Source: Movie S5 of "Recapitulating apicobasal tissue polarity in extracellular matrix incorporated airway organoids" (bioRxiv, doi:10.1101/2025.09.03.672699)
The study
The authors build airway organoids from human bronchial epithelial cells mixed with microparticles of decellularized human lung airway matrix (dECM). The epithelium faces outward, with its cilia on the outside. After about three weeks of differentiation, the authors examine cell types, organoid motility and survival of freezing.

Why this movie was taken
It belongs to a set (Movies S4-6) cited for a motility test comparing untreated organoids with organoids given 1 mM EHNA, a dynein ATPase inhibitor, using dECM from three donors. The file has no caption, so the donor and whether this well is control or EHNA-treated are unsure. Mature organoids (day 21-28) lie in a flat-bottom well, with no hydrogel embedding. Single brightfield panel, no fluorescent marker; brightness is uneven across the field. Coloured lines are computer-tracked paths of individual organoids, not stains. The printed clock runs from 00:01 to 05:00 (min:s), about 1 s per frame. The scale bar is unlabelled; it is probably 500 µm, as in the related figure.

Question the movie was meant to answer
How much, and along what paths, does each organoid move over five minutes?

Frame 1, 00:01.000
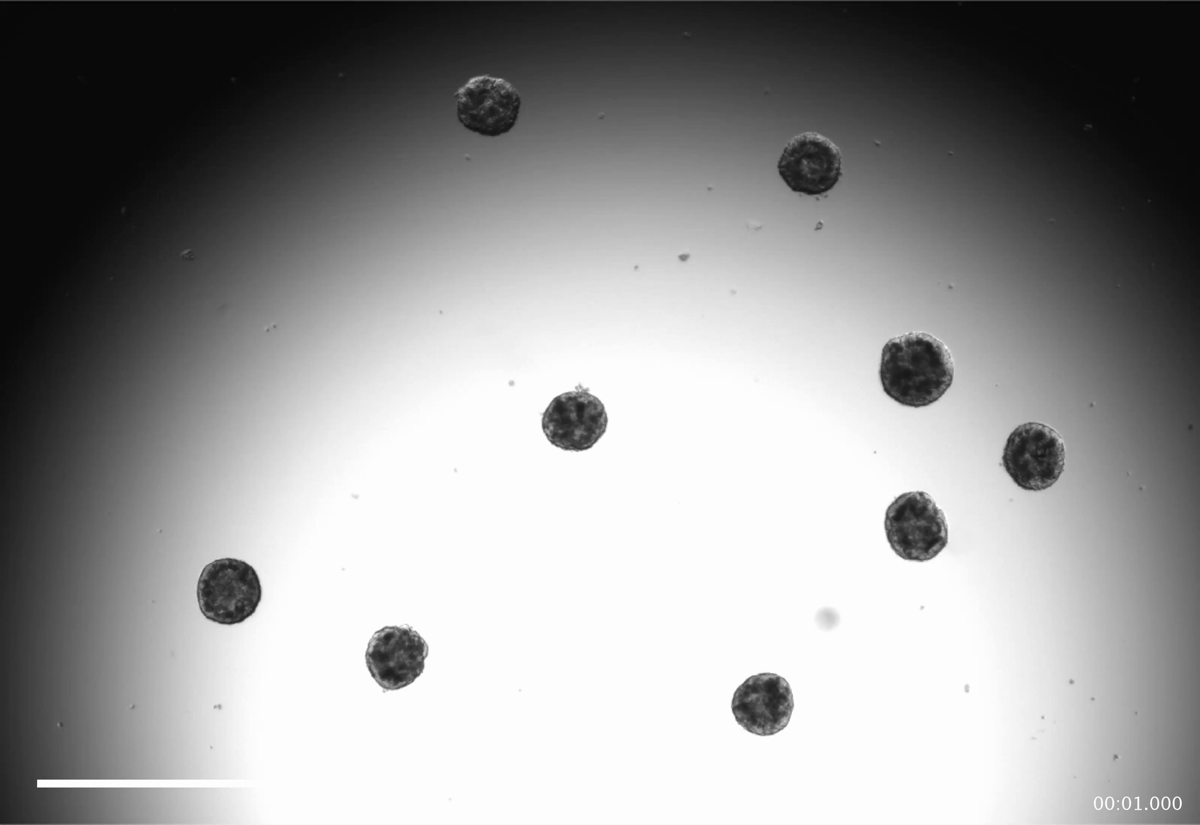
Nine airway organoids rest separately on the well floor, each a compact ball of human bronchial epithelial cells built around fragments of decellularized lung matrix. The polarity is apical-out: basal surfaces should face the matrix inside, while multiciliated cells carry their cilia on the outer surface. The smooth, paler rim around each organoid fits a continuous epithelium, and the dark, mottled interior is probably dense cells and matrix, though brightfield cannot separate them.

In the airway, axonemal dyneins use ATP to slide microtubule doublets, bending cilia in coordinated strokes that carry mucus. With no hydrogel to hold an organoid, the same strokes push against the medium and can roll, spin or propel the whole body. Net travel therefore reports not only beating but also how unevenly ciliated patches are distributed and aligned; evenly opposed forces could cancel or produce spin alone. EHNA, by blocking dynein's ATPase, should weaken this drive, but whether this well received it is unknown.

At one second, the organoids look intact and similar in size, with one somewhat larger and a small clump, perhaps mucus or shed cells, attached to another. Individual cilia are not resolved and no tracks have accumulated, so this frame gives only starting positions, not evidence of beating.

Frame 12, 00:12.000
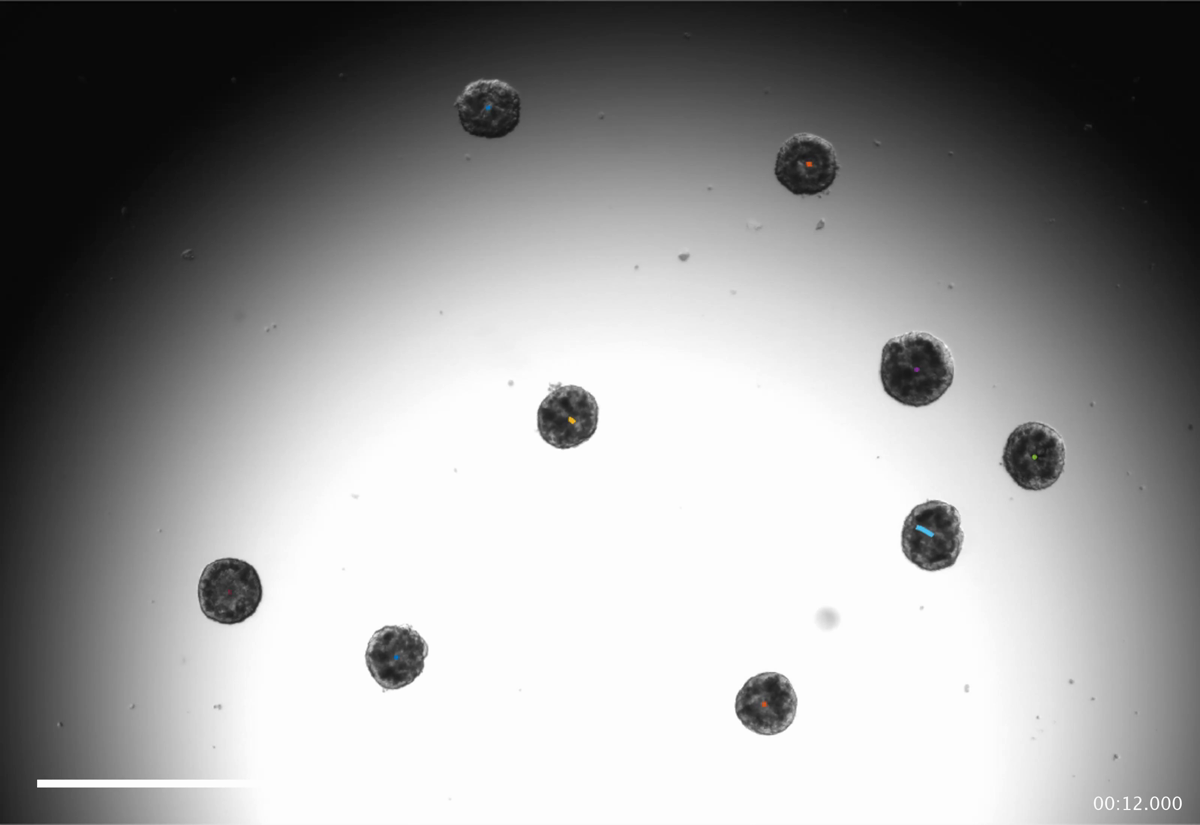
One organoid is already travelling while most of its neighbours barely move, so propulsion differs between organoids within the same well. The mover, just below the largest organoid, covers roughly a third of its own diameter in 11 seconds along a nearly straight track. This steady course would fit ciliated patches whose strokes add up to a persistent net force.

The central organoid instead mainly turns: its attached clump swings counterclockwise around the rim by about a tenth of a turn, while its centre shifts only slightly. Its cilia probably generate more torque than net thrust. The upper-right organoid creeps sideways; the largest and leftmost stay almost in place.

Most background debris holds its position, arguing against stage drift, and the organoids' differing motions make one shared current unlikely. Ciliary beating is therefore the likeliest drive, though still unresolved. A nearly still organoid may have balanced, weak or few beating cilia, or may stick to the floor, so this variation alone cannot identify the treatment.

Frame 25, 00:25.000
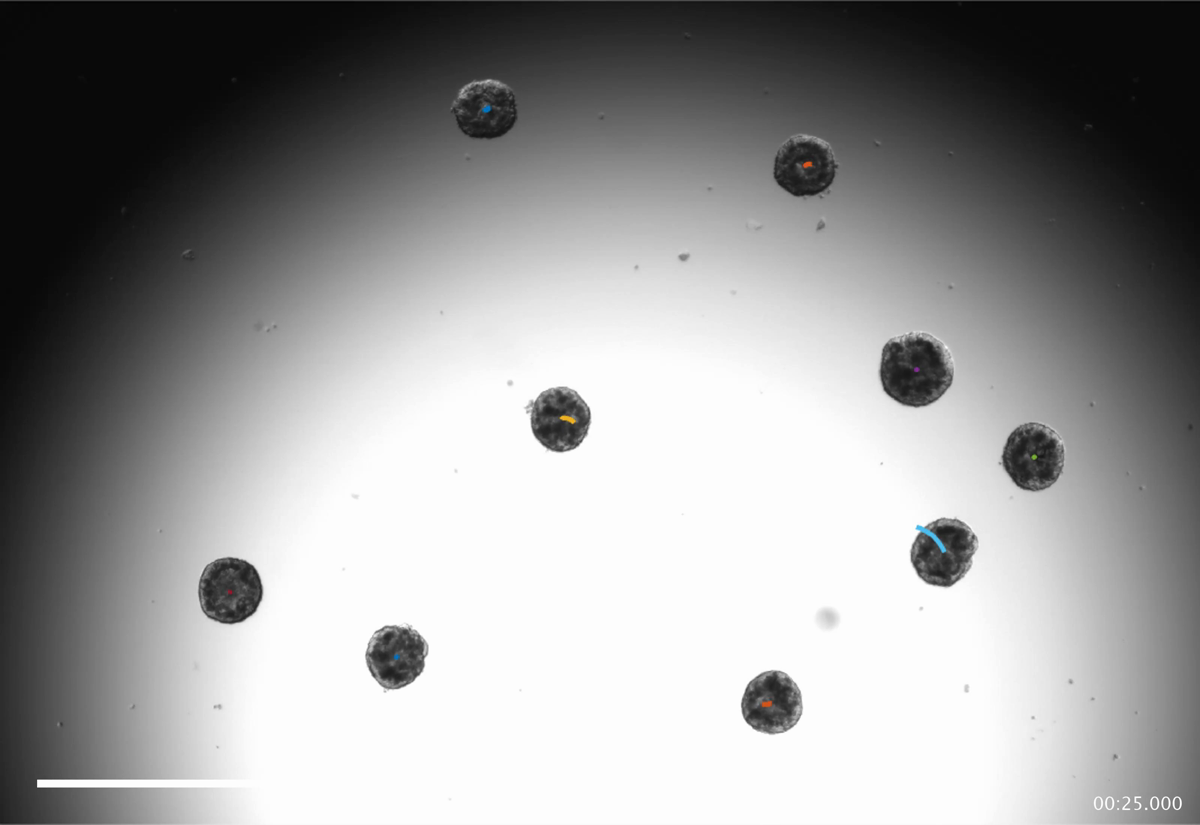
The fastest organoid probably propels and turns itself at once: it keeps its pace, adding about another third of a diameter in 13 seconds, but its track bends clockwise. This corrects the earlier reading of a straight, steady course. A dark mark inside it swings the same way, from lower right toward the bottom, so the body seems to rotate as its path curves. That is what off-centre thrust from ciliated patches fixed to the body would produce, since each turn of the epithelium also turns the thrust.

The central organoid keeps spinning counterclockwise, its clump passing from top to left by roughly an eighth of a turn as its centre drifts slightly left. The lowest organoid has begun creeping right, while the largest and leftmost stay put. Opposite spins and drifts further weaken a shared current as the cause. The sustained motion suggests active dynein in at least these organoids, but does not settle the treatment.

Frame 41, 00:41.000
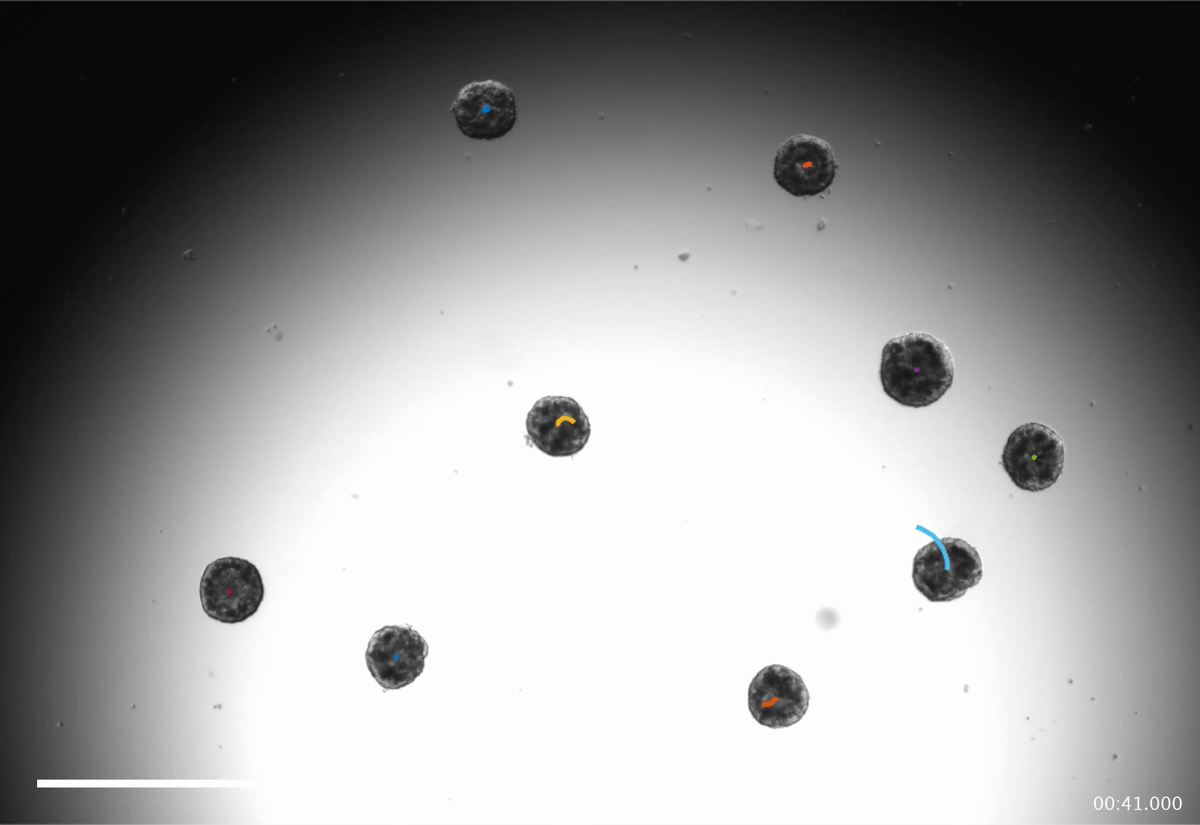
The moving organoids seem to carry their thrust with them as they turn, strengthening the off-centre thrust explanation. In the fastest one, the bulge on its right edge rotates clockwise by less than a tenth of a turn while its heading swings downward by a similar angle, as expected if the driving ciliated patches are fixed in the epithelium. It advances only about a quarter of a diameter in 16 seconds, somewhat slower than before. Perhaps part of its thrust now points out of the plane, or floor drag has risen; weaker beating cannot be excluded.

The central organoid shows the mirror image: its clump swings counterclockwise by roughly another eighth of a turn, from upper left to lower left, and its short path hooks from left to downward in the same sense. The lowest organoid's creep also curves from right to upward. The upper-right organoid has stalled, and the remaining five scarcely move, so strong propulsion remains confined to a minority here.

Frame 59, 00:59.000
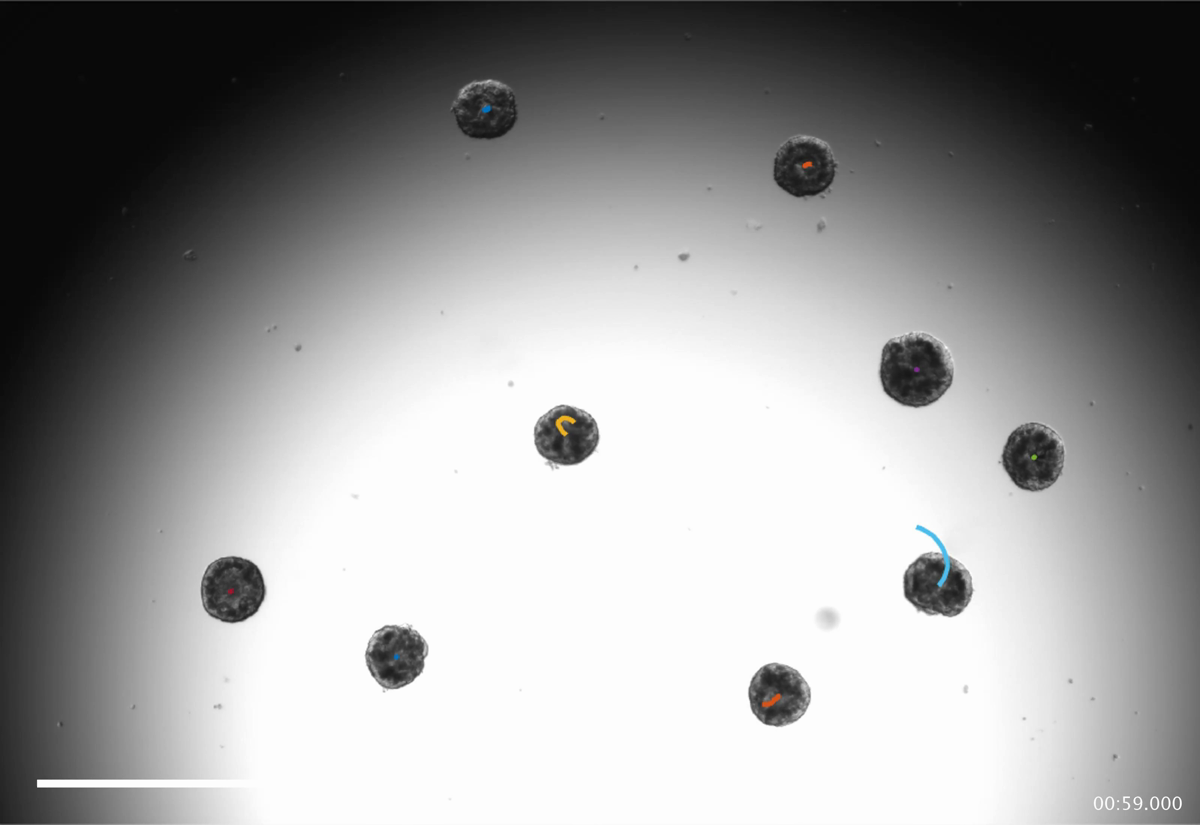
The off-centre thrust explanation holds: the fastest organoid keeps bending clockwise, its bulge rotating from right to lower right as its heading swings from downward to down-left. Its heading has now swung through roughly a quarter-circle and its body has turned somewhat more, over a third of a turn. It adds about another quarter of a diameter in 18 seconds, so its beating patches probably still drive it, without regaining its early pace.

The central organoid's path hooks into a C as its clump turns counterclockwise toward the bottom, by about a tenth of a turn. Its spin seems to be easing, perhaps from weaker torque or more floor drag. The lowest organoid has almost stopped travelling but still turns slowly counterclockwise in place, so its cilia are probably not idle.

The earlier argument against currents needs softening: a loose particle near the leftmost organoids drifts right and down nearly as fast as the fastest organoid, and one farther up does so slightly faster, while others, probably stuck to the floor, stay put. But a particle above the centre moves almost straight down and one at the right margin slowly left, so this is a gentle inward flow, from convection or cilia, rather than one shared direction. It could contribute to the central organoid's drift, but less readily explains the opposite spins.

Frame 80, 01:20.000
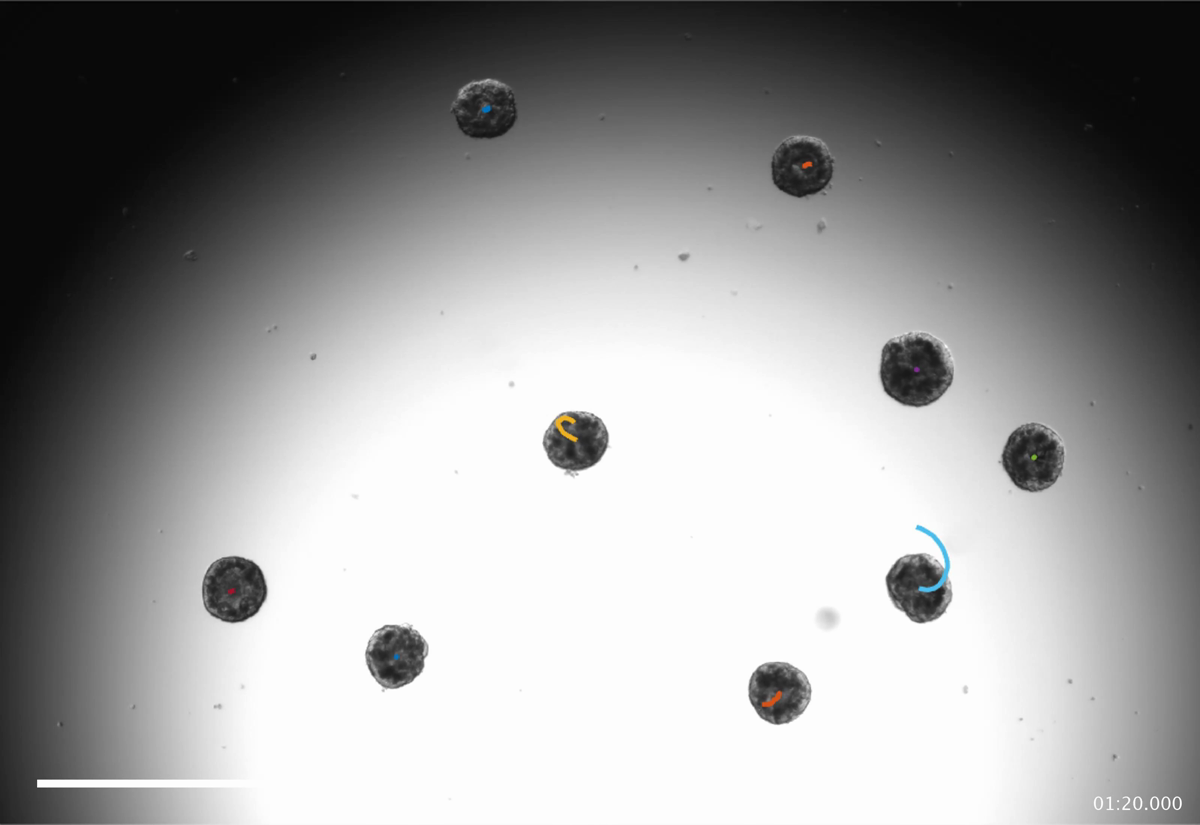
The fastest organoid is still driving itself, and now travels leftward. Drift cannot account for this: on the left of the field loose particles keep moving right and down, and the few near this organoid that move leftward cover a small fraction of its distance. Active ciliary beating remains the best explanation. It adds about another quarter of a diameter in 21 seconds, slightly slower again, and its path has curled into nearly a half-circle.

Its bulge turns clockwise by about a tenth of a turn, while its heading swings further, from down-left to leftward and beginning to tip up. Thrust rigidly fixed to the epithelium and turning only in the image plane is therefore too simple; rolling out of plane, uneven floor contact or a changing balance between ciliated patches could add to the bend.

The central organoid's spin eases further, its clump turning about a twentieth of a turn counterclockwise. It drifts right and down, somewhat like the particles to its upper left, though a nearer one to its right moves almost straight down; passive carriage is plausible for part of this motion, and the residual spin suggests some ciliary torque. The lowest organoid also keeps turning slowly counterclockwise with little travel; the others shift only slightly or not at all.

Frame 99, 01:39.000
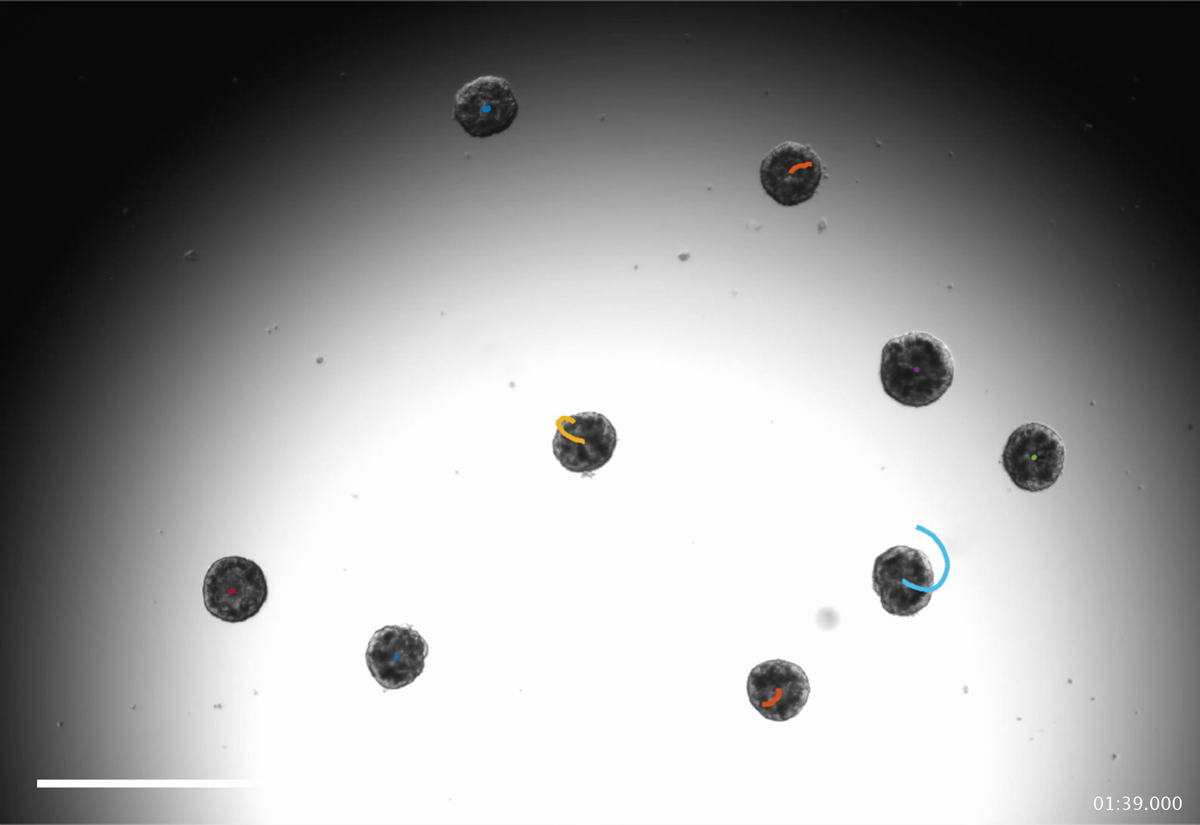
The upper-right organoid has regained net thrust after its stall: it moves left and down at a fairly steady pace, covering about a fifth of a diameter in 19 seconds. It also starts to turn, the debris on its rim swinging counterclockwise by about an eighth of a turn. Travel and spin return together while the debris lying beside it stays put, so a local flow does not explain either. Its earlier pause therefore need not mean that its cilia had lost dynein activity; slipping free of the floor could restore both at once, as could renewed beating.

The fastest organoid adds slightly over a quarter of a diameter and now heads up-left, taking its path to about a half-circle. Its earlier slowing has not continued, which argues against progressive failure of its ciliary drive. Its bulge turns clockwise toward the bottom, again supporting off-centre thrust.

The central organoid now barely spins and drifts right; the particle to its upper left moves the same way but slows, so passive carriage explains part of its motion at most. The lowest and topmost organoids each turn counterclockwise by about a twentieth of a turn almost in place, the lowest curling slightly up-left. The remaining four barely move.

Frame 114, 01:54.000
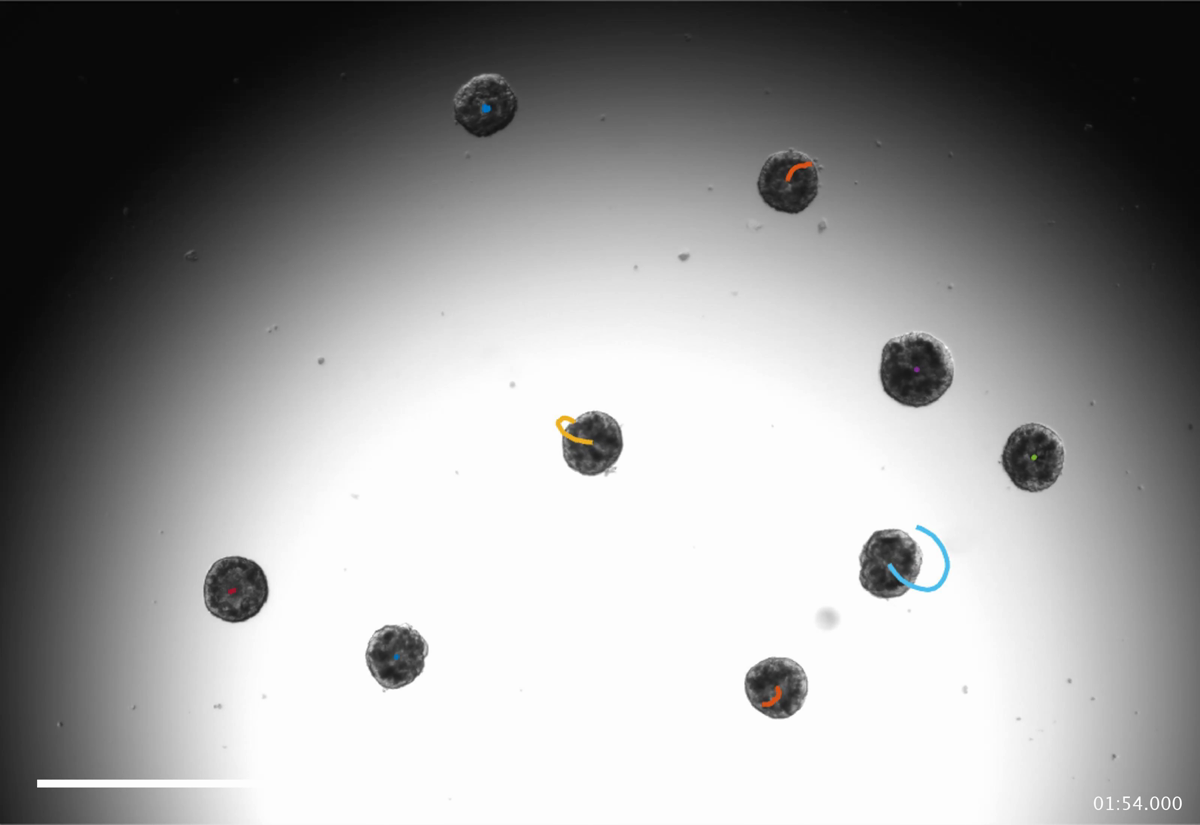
The fastest organoid has regained much of its early pace, so its earlier slowing reflected a reversible change in drive or drag rather than exhausted ciliary dynein. It covers about a third of a diameter in 15 seconds, heading up and left. Its bulge continues clockwise from the bottom toward the lower left, still consistent with off-centre thrust. Whether more patches now push in the same direction or floor contact has eased cannot be resolved.

The central organoid's spin has picked up again: its clump swings counterclockwise from the bottom to the lower right by about a twelfth of a turn. The earlier near-stop was therefore a lull. Its rightward drift also continues although the particle to its upper left has almost halted and those to its right move mainly down, so its cilia probably supply thrust as well as torque.

The upper-right organoid keeps creeping, its path bending from leftward to almost straight down while its body turns counterclockwise in the same sense by about a twelfth of a turn, as thrust fixed to the epithelium would predict. The lowest organoid still turns slowly in the same sense; the others barely travel.

